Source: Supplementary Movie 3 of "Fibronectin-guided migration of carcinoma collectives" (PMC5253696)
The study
The authors plate human head and neck squamous carcinoma cells on de-cellularized, fibrillar matrix made by cultured fibroblasts, film them, and test how matrix components and the integrins that bind them bear on cell movement.

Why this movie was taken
It is part of the tests with function-blocking antibodies. CAL33 cells were seeded on matrix made by telomerase-immortalized human skin fibroblasts (TIFs; the fibroblasts themselves have been removed) and filmed from 12 h after seeding with a blocking antibody to integrin α9β1 (in the paper, clone Y9A2, 10 µg/ml). Single panel, phase contrast, no fluorescent marker; the paper's video microscopy used a 10x air objective. One image every 5 min, 73 frames; the printed clock, read as hours:minutes, runs from 00:00 to 06:00. There is a scale bar, but its length is not given. The frames carry no treatment label, so that this field is antibody-treated is taken from the caption; no untreated control is shown alongside.

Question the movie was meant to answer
How do CAL33 cells and cell groups on the fibroblast-derived matrix behave over time when α9β1 is targeted by the antibody?

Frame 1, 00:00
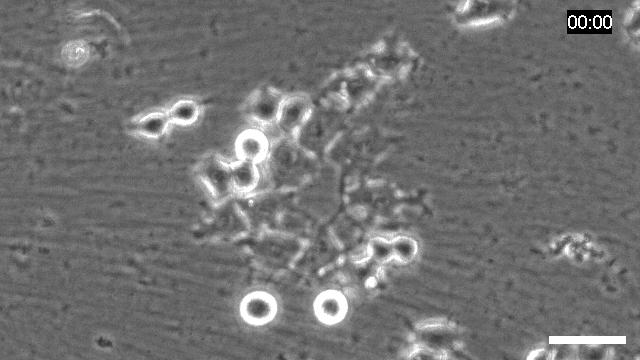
CAL33 cells are squamous carcinoma cells that keep epithelial habits: they hold on to one another through cell-cell junctions and grip the substrate through integrins, which couple matrix fibrils to the actomyosin that spreads and pulls the cell. Here the substrate is the fibrillar matrix left by skin fibroblasts, and its fine parallel striations, running roughly along one axis, could guide movement. In other systems α9β1 binds tenascin-C and the EDA domain of fibronectin, both typical fibroblast products. Blocking it tests whether cells need this contact to spread, move or stay together, since other integrins remain available.

Twelve hours after seeding, the cells are in mixed states. A central group has flattened into an irregular, thin island, where short phase-bright and dark segments probably mark cell borders and overlapping edges. On its flank and margin sit thicker, rounder cells and pairs, with another pair lying apart. Two strongly refractile spheres below the island are barely spread; they could be weakly attached, in mitosis or dying, and the pairs could be sister cells or simply neighbours that have adhered. So junctions and adhesion to matrix exist in at least part of the population. A single frame cannot show movement, nor, without a control, what the antibody has changed.

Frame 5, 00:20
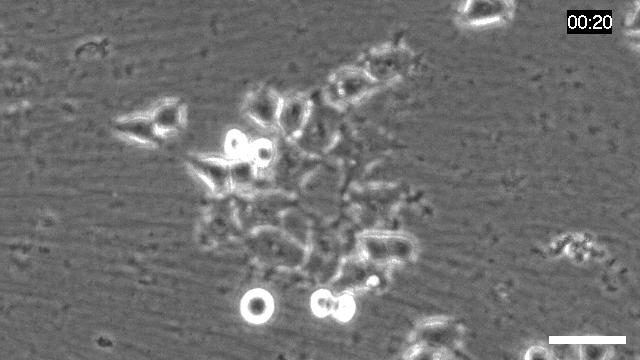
Cells in this group are dividing. The round cell on the island's flank cleaves by 00:15 and its two daughters sit further apart at 00:20; one of the two spheres below the island splits between 00:15 and 00:20. That settles these two as mitotic: their rounding reflects cortical tension and reduced adhesion, and an actomyosin ring then probably pinches each one in two. The other sphere stays round and remains unresolved.

Meanwhile the pairs flatten. The detached pair becomes angular and pointed, shifting slightly outward away from the island, and the pair at the island's lower edge loses its rounded outline and broadens. This would fit sisters re-spreading after earlier divisions, although those were not seen. Renewed spreading suggests that integrins other than α9β1 can still support attachment, if the block is complete. The island's thin cells reshape their borders without the group moving away.

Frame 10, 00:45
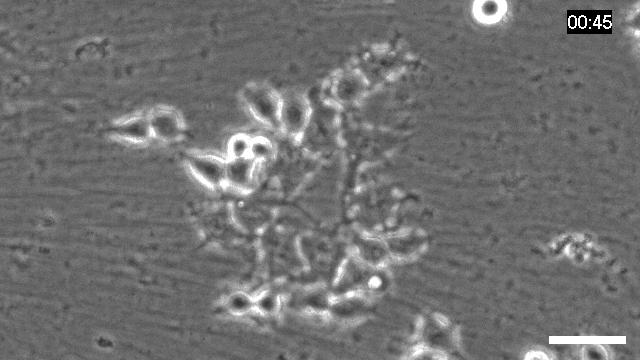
The last unresolved sphere was mitotic too: its cell elongates by 00:25 and is two daughters by 00:30. By 00:45 those sisters have lost most of their halo but keep a compact, paired outline, and the pair that cleaved beside them has become lower and broader against the island's lower margin. Shedding the rounded form thus takes roughly 15 to 25 minutes, probably as cortical tension falls and integrin adhesions re-form, and spreading is not yet finished. All three divisions so far, counting the one on the flank, place their daughters roughly along the fibril axis; matrix-guided spindle orientation is possible, but three divisions cannot show it.

The sisters on the island's flank, which divided earlier, remain round and refractile beside their neighbours. Crowding or limited access to matrix may delay their spreading. Near the upper edge of the field, a previously angular cell has rounded into a sphere, probably entering mitosis.

The detached pair stays joined, and its leading cell extends a tip along the fibrils, but the outward shift of the first 20 minutes has nearly stopped. Attachment, division and spreading continue under the antibody; the island changes shape but stays in place.

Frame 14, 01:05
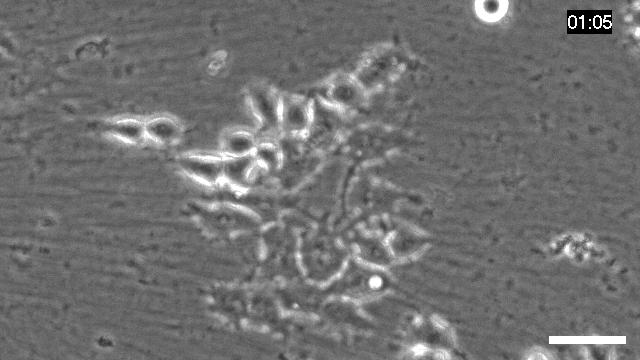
The newly divided cells are rejoining the epithelial sheet. At the lower margin, the pair still compact at 00:45 loses its paired outline by 00:55 and becomes thin, with ragged edges. Full flattening therefore takes about 25 to 35 minutes for this pair, longer than the loss of the rounded form alone. The flank sisters, 50 minutes or more after cleavage, are only now losing their halos: one broadens against its neighbours while the other settles lower between them. Their delay still fits crowding, though it does not prove it.

Inside the island, a cell's border sharpens into a continuous curved edge by 01:05. The cell is probably thickening or pressing against its neighbours, since phase contrast cannot identify junction proteins. The outermost flank cells lengthen along the fibrils, consistent with contact guidance, and the detached pair becomes lower and more elongated but travels little.

The sphere near the upper edge stays round and undivided. Cells continue to spread and rearrange under the antibody without clear displacement of the group.

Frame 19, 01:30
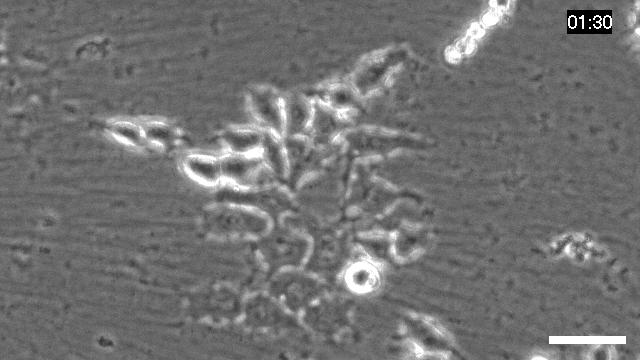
Division is still under way, now from within the spread island. A flattened cell at its lower right, recognisable by a bright inclusion, pulls in its edges between 01:15 and 01:20 and is a refractile sphere by 01:25. So abrupt a change points to mitotic entry, with rising cortical tension and adhesion disassembly, though it has not yet cleaved. The sphere near the upper edge becomes two-lobed at 01:15, supporting mitosis. It then forms a bright, beaded string instead of flattening, perhaps blebbing daughters; injury or additional cells drifting in are possible.

On the island's right, a cell draws out a tapered process along the fibrils, consistent with contact guidance under the antibody. The outermost flank cells instead lose their pointed tip by 01:30, so their earlier elongation was reversible. The continuous curved border I described at 01:05 opens within five minutes, and new arcs form nearby, so island borders are being remodelled rather than settling. The island and the detached pair still make little net progress.

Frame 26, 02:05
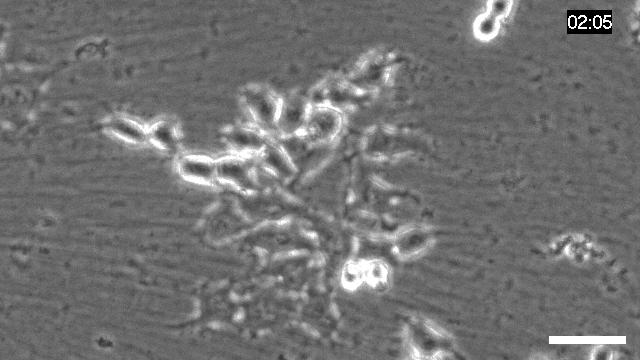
The cell that rounded out of the spread island completes division: it stays a sphere through 01:55, grows lopsided at 02:00 and is two daughters by 02:05. Rounding to cleavage thus takes about 40 minutes, close to the roughly 50 minutes from rounding to two lobes in the upper-edge cell, suggesting that mitosis proceeds without a long arrest. The sisters again lie roughly along the fibrils, though even five divisions, one of them only probable, are too few to establish matrix-guided orientation.

Near the upper edge, the beaded string draws back and resolves into smooth, round cells. This favours blebbing daughters that recover over progressive death, although part of the group is out of view.

Within the island, the curved front on its left side gives way to a long oblique border, while an upper cell acquires a smooth, rounded margin. Neighbours are probably sliding and changing their overlap through actomyosin pulling and junction turnover. The right-hand tapered process becomes blunter and fainter, so that extension was also temporary. Shape remains dynamic under the antibody, but the group's net displacement is still small.

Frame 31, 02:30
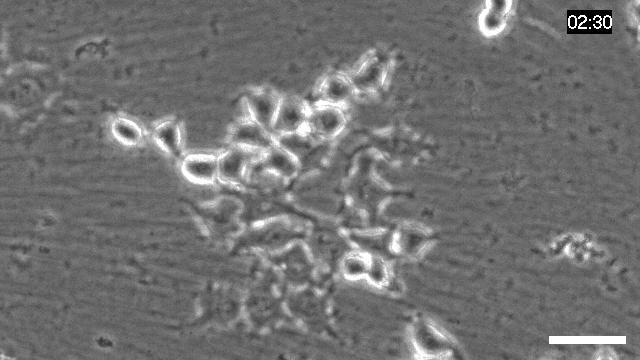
The newest sisters are leaving mitosis at different rates. The outer one has an irregular, probably blebbing surface at 02:10-02:15, then dims and puts out a thin skirt away from its sister by 02:30. The inner one becomes smooth but stays rounder and brighter. Access to free matrix on the outer side may explain this, since both left cytokinesis together. The pair at the upper edge is still round about 75 minutes after it became two-lobed, so re-spreading time varies widely here.

The island's upper cells become more compact, with darker bodies and sharper shared borders, probably through contraction and closer cell-cell contact. One draws back an oblique process that edged the smooth, triangular area in the island's centre. That area was already there at 00:45, so it was not opened by this retraction; it may be exposed matrix or a very thin lamella.

The detached pair's leading cell withdraws its pointed tip and rounds by 02:30, thinning its contact with its partner. Its outward shift, about two-thirds of a rounded cell's width since the start, has stopped, so the protrusion did not become sustained migration.

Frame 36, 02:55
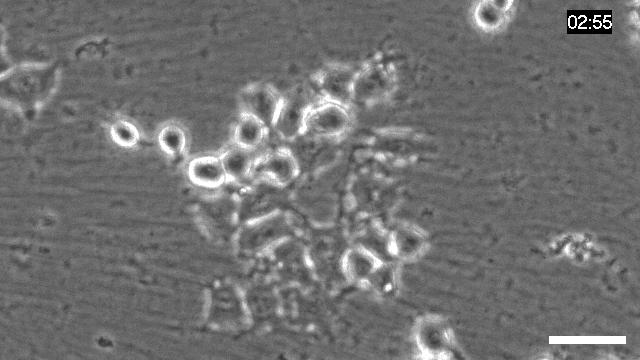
Neighbouring cells are now moving in opposite directions between rounding and spreading. In the island's upper left, one cell frees itself from its angular contacts and is a smooth, refractile ring by 02:50. Followed back, it appears to be one of the flank sisters that cleaved at 00:15, so a second mitosis so soon is very unlikely and contraction is the better reading. The detached pair's second cell also goes from triangular to round by 02:50. Both members are now compact, with a slightly wider gap between them. That suggests weakened grip rather than migration, perhaps because contractility exceeds adhesion to matrix.

Other cells flatten. About 50 minutes after cleavage, the inner sister in the lower-right cluster broadens into a polygon and regains angular contacts with its neighbours, so its slower exit from mitosis was only a delay. The two cells at the island's upper tip lose their halos and spread, reversing their earlier compaction. On the right, a thin cell forms straight edges along the fibrils, consistent with contact guidance.

The smooth central area persists, and the island still does not move as a unit.

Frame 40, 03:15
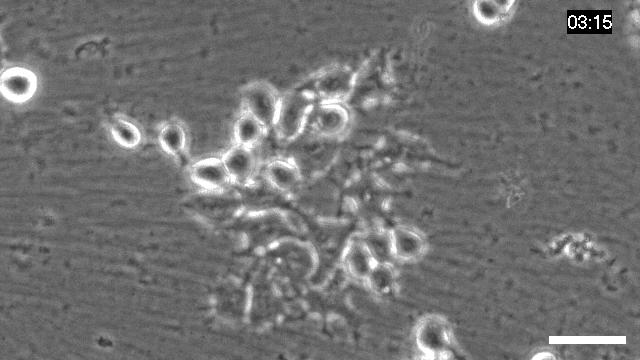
A flattened cell on the side away from the island, just beyond the detached pair, is probably entering mitosis. Its corners withdraw by 03:00 and it is a strongly refractile sphere by 03:10, fitting adhesion disassembly and rising cortical tension. It has not yet cleaved, so detachment by contraction alone remains possible.

The detached pair is regaining polarity. Its inner cell tapers toward the island's flank and seems to touch it, while the outer cell lengthens obliquely with a faint skirt on its free side. Their loss of grip was therefore partial at most. The compact flank cells, including the ring-shaped one of 02:50, dim and press into angular contacts without dividing, as expected of contraction rather than mitosis.

In the lower island, separate border segments join into a smooth arc, probably one cell's edge under tension. The thin right-hand cell loses its straight edges and extends a tapered tip outward, while the uppermost cell flattens further. The upper-edge pair remains round two hours after becoming two-lobed.

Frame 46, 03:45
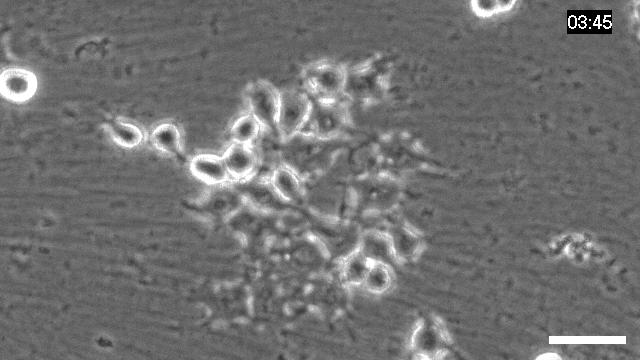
Cells inside the island are polarising and flattening while others contract, so shape changes still exceed travel. A compact cell on the inner flank, which appears to be the other flank sister of the first division, becomes a spindle by 03:30 and tapers into a thin process toward the island's centre, along the lower border of the smooth area. Its body follows only slightly, so this is probably protrusion or traction between neighbours rather than sustained migration. Because the process crosses the fibrils obliquely, neighbouring cells may guide it more than the matrix does.

The round cell in the upper island flattens into an angular cell without dividing, indicating reversible contraction. In the lower-right cluster, the two sisters that cleaved at 02:05 round up again by 03:40 as the outermost cell spreads; re-spreading after mitosis was therefore not a settled state for them. The smooth lower arc shrinks to a short segment, so that edge was transient.

In the detached pair, the inner cell withdraws toward its partner, narrowing their gap while keeping a thin tail toward the flank. The isolated sphere remains uncleaved 35 minutes after rounding, still compatible with mitosis given the roughly 40 minutes seen earlier.

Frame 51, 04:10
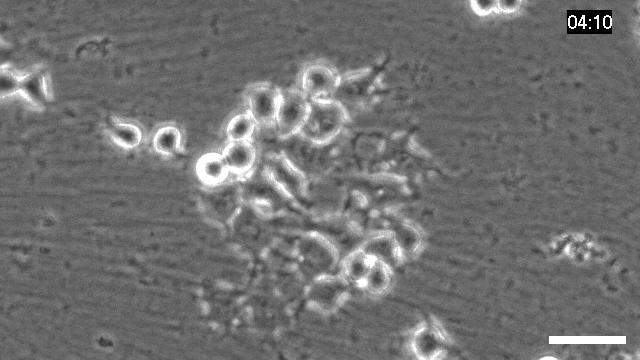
The isolated cell completes mitosis, so its rounding before 03:10 was mitotic entry. It is two-lobed at 03:50, about 40 minutes after becoming a sphere, matching the earlier division. Its surface is irregular and probably blebbing at 03:55, yet by 04:10 the visible daughter is angular with a thin skirt on its free side, still joined to its sister. Attachment thus recovers within 20 minutes under the antibody, and open matrix may help. The axis again lies roughly along the fibrils.

The outermost flank cell changes abruptly from oval to a strongly refractile sphere by 03:55 and stays uncleaved. Mitotic entry is likely, but contraction cannot be excluded. The detached pair's inner cell rounds and shortens its tail, losing visible contact with the flank.

Within the island, upper cells retract processes and bulge into smooth, convex outlines, suggesting renewed contraction. The inner spindle instead broadens and lengthens, but still travels little. The lower arc re-forms as a longer curve, so that border is repeatedly remodelled.

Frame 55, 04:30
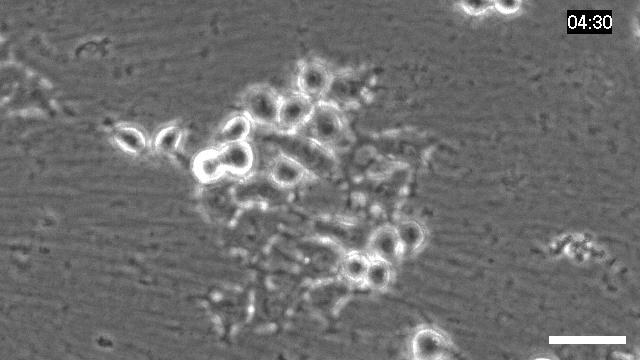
The isolated daughters finish leaving mitosis: their bright halos vanish and they become a thin, ragged-edged sheet by 04:30, about 40 minutes after becoming two-lobed. Even on open matrix, then, full flattening is slower than the first skirt suggested, but adhesion recovers well under the antibody.

The island's inner spindle loses its polarity. It shortens from 04:15 and is oval by 04:25-04:30 with only a short tip left, so its elongation was another reversible excursion. Just above it, a flatter cell takes on a long oblique shape, probably using the space between its neighbours. The largest smooth-edged upper cell loses its sharp rim and spreads, while two lower-right cells contract into round bodies.

The flank sphere and its neighbour now form a dumbbell with a continuous neck. Both bodies were already present, so closer contact between round cells is likelier than cleavage. The detached pair lengthens again, the inner cell extending a thin process toward the flank, without sustained travel.

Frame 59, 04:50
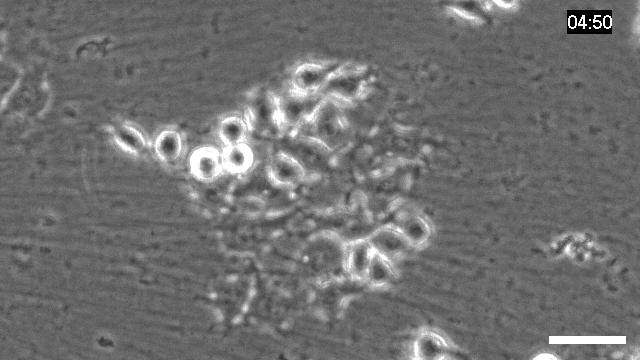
The flank dumbbell parts into two strongly refractile spheres by 04:35-04:40, but these are neighbours separating rather than daughters. A straight border already divided them at 02:55, and each sphere is as wide as the cells that rounded for division earlier, about a third wider than newborn daughters. The inner cell has therefore rounded up in its turn, so both may now be in mitosis, although strong contraction would look similar. The cell above them rounds further, and none has started to spread.

Most other compact cells are flattening. Upper-island cells exchange rounded rims for straight, sharp shared borders from 04:35, probably as contractility falls and neighbours press together. The two round lower-right cells become angular by 04:40-04:50 without dividing, so their contraction was reversible. At the upper edge, one long-rounded cell finally elongates around 04:45, about three and a half hours after the pair became two-lobed, showing that it kept the capacity to adhere.

The detached pair diverges: the outer cell stays elongated along the fibrils with a pointed tip, while the inner one withdraws its process and rounds by 04:50. Local shape cycles under the antibody still outweigh net travel.

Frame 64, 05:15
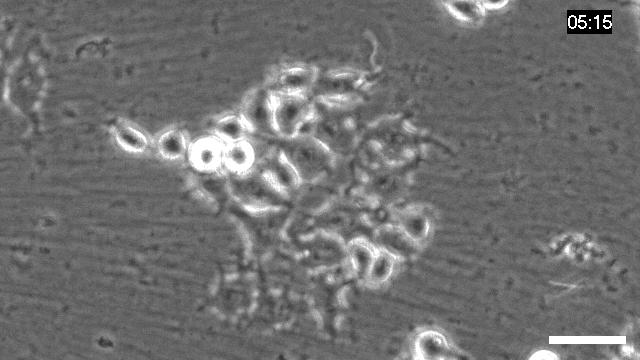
Thin cells across the island's lower half are pulling their borders taut. By 05:00, two straight edges converge to a point where only beads had been visible. One arm soon breaks up, while the other bends but persists. Just above, a cell's lower edge becomes a smooth, thick arc by 05:10-05:15. Local actomyosin tension, with neighbours sliding over or away from one another, probably explains this. Upper cells swell against sharp shared borders, and the inner oval cell narrows between its neighbours.

The two flank spheres stay round and uncleaved, the outer one 80 minutes after it rounded and the inner one about 40. Other cells in this field cleaved 40 to 50 minutes after rounding, so if the outer sphere is mitotic it is delayed, perhaps by crowding; prolonged contraction is the alternative. The cell above them flattens into a wedge without dividing.

On the right, a thin cell keeps a tapered process outward from 04:55 to 05:15, yet its body barely follows. The upper-edge cell becomes rounder again, so its re-spreading was incomplete. The detached pair hardly moves.

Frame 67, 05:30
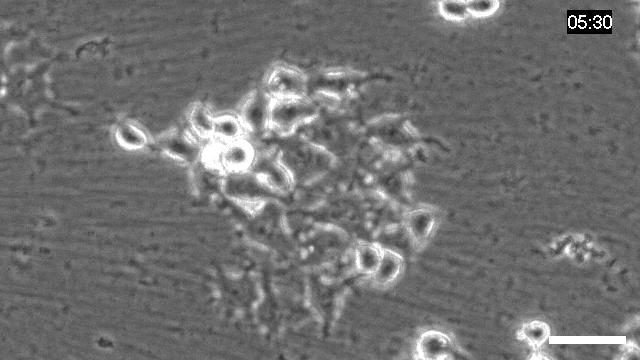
The outer flank sphere now divides: it stretches at 05:25 and by 05:30 forms two bodies, one still bright against the inner sphere, the other dimmer and irregular beside the cell above, where there had been only matrix. This adds a cell to the cluster. It rounded at 03:55, so its mitosis took about 90 minutes, roughly twice as long as the earlier 40 to 50. Its axis crosses the fibrils, which weakens the idea of matrix-guided spindles; pressing neighbours may have set the axis and perhaps also slowed the division. The inner sphere, round since 04:35, stays unresolved.

At the lower edge of the field another sphere becomes two-lobed, with a blebbing surface, perhaps also dividing.

The detached pair swaps states: the inner cell flattens into a thin triangle while the outer rounds. A lower-right cell turns angular, and the uppermost right cell extends a tapered process along the fibrils. Protrusion under the antibody continues, still without group displacement.

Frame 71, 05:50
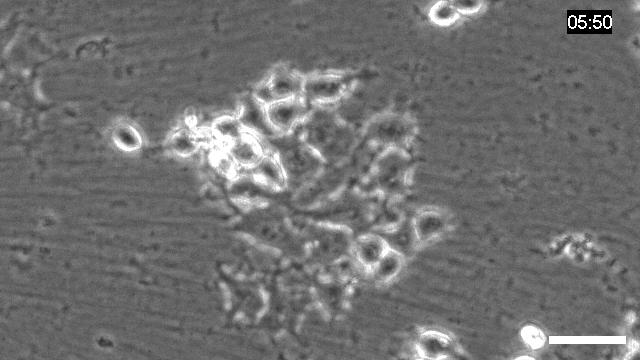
The flank daughters are leaving mitosis through violent, short-lived protrusion. The outer daughter thins within five minutes into an outward process, grows a beaded tip by 05:40 and withdraws it by 05:50, while its sister blebs along its lower margin and then dims in part. The upper-edge cell did the same after becoming two-lobed, drawing out a beaded string and then rounding, so this behaviour fits fresh daughters. Blebs are known in cells undergoing cytokinesis (PMC6391022); here the daughters may be pushing with cortical pressure before they grip the matrix. The inner sphere keeps a bright rim until 05:45, then becomes a broader, dimmer cell by 05:50 without cleaving.

The detached pair's inner cell rounds again against the flank, and the gap to its partner widens as a fine dark process forms between them. On the island's right, a cell retracts its tapered process by 05:40, and it and the cell below gain smooth, arched outlines, probably through contraction.

The lower-edge sphere also blebs until 05:40, then becomes compact and uniformly refractile, the sequence seen at the upper edge. A late-mitotic daughter is therefore likely, though early death is not excluded. The island stays in place.

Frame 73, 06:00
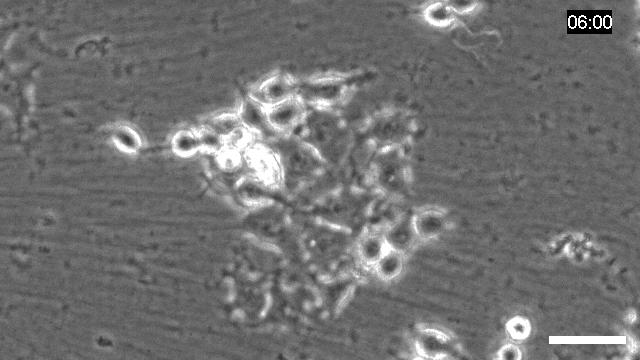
The flank cluster thickens again instead of spreading. Its inner cell is dim and angular at 05:55, but by 06:00 it and its neighbour form one large, refractile mass, probably thickened and piled together under actomyosin tension. This comes about 85 minutes after the inner cell rounded, close to the delay before the outer one cleaved, so a late mitosis with blebbing is also possible. The blebbing body beside it becomes a smooth sphere of about a daughter's size. The cell below instead draws out a thin process toward the island's centre.

In the detached pair, the inner cell sheds its blebs and rounds against the flank, while the fine process still bridges to its partner along the fibrils, keeping them in contact. On the right, the arched outlines break into beads as those cells relax. The lower-edge sphere regains a smooth ring and shifts together with a second sphere, which suggests loose attachment and makes early death less likely.

Over six hours, these cells divided, spread and protruded under the antibody, yet the island's centre shifted by only about a tenth of a rounded cell's width. This field alone cannot credit that immobility to α9β1 blockade.

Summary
CAL33 cells hold one another through junctions and grip fibroblast matrix through integrins, while actomyosin tension decides whether each spreads or rounds. An island and a detached pair were present at 00:00. A flank sphere cleaved by 00:15 and two spheres below the island by 00:20 and 00:30; the lower daughters flattened into the island's margin by about 01:05. An upper-edge cell rounded by 00:30 and was two-lobed at 01:15. A spread island cell rounded by 01:25 and cleaved by 02:05; an isolated cell rounded by 03:10, was two-lobed at 03:50 and its daughters had flattened by 04:30. Mitotic cells thus lost and regained spreading under the antibody, and these three took 40 to 50 minutes from rounding to cleavage. The outer flank cell took about twice as long, rounding at 03:55 and dividing at 05:25-05:30, after which its daughters blebbed.

Between divisions, cells cycled between flattening and contraction: tapered processes formed and withdrew within tens of minutes, borders sharpened and dissolved, and the sisters of 02:05 rounded again by 03:40. The detached pair shifted outward by over half a rounded cell's width in the first hour, then stalled; its inner cell later returned to the flank, so the gap nearly doubled. The island changed outline but its centre moved only about a tenth of a cell width.

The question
The movie answers this partly. With α9β1 targeted, CAL33 cells still attach, divide, re-spread and extend processes, some along the fibrils, but neither the island nor the detached pair makes sustained progress. Comparing 00:00, 03:15 and 06:00 shows the group in the same place with a changing outline; 01:30 and 04:50 show spread and rounded cells coexisting. The paper's companion movie without antibody differs: over the same six hours a leading group there travels about five rounded cell widths, largely along the fibrils, drawing out a chain of followers from a sheet with sharp, continuous borders. In the companion αvβ6-blocked movie the island also stays put, and most of its cells round up, more than here. Protrusion without net travel would therefore fit a block that spares basic adhesion while weakening coordinated or persistent migration. It is not proof: each condition is one field, the untreated group began as a strand on a larger sheet, and block completeness is unknown. In melanoma cells full activation of α9β1 goes with less migration (PMC4919783), so the direction of its effect cannot be assumed. Several tracked fields per condition with an isotype control antibody are needed.

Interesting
First, timing around division varied widely. Daughters on open matrix and at the island's lower margin flattened within roughly 25 to 40 minutes, flank sisters took 50 minutes or longer, and the upper-edge pair stayed mostly round for hours; the slowest mitosis was also in the crowded flank. Crowding or local matrix differences could explain this. I am confident of the variation, not its cause. Scoring many divisions against neighbour number and labelled fibronectin or tenascin-C, with and without antibody, would test it.

Second, processes and rounding repeatedly reversed with little movement of the body. Adhesions may be too weak or short-lived to carry traction, or neighbours may pull in opposing directions. I am confident of the reversals, but their mechanism is a guess; paxillin imaging, traction measurements and mild myosin inhibition could separate these.

Third, daughters at the upper edge, the flank and probably the lower edge threw out beaded, blebbing processes just after cleavage and then rounded. Cortical pressure acting before the cells regain grip could cause this, whereas the daughters below the island showed little of it. The flank mass at 06:00 may be contraction or another such division; my confidence there is low. Longer filming with histone and viability reporters, in treated and untreated fields, would decide.

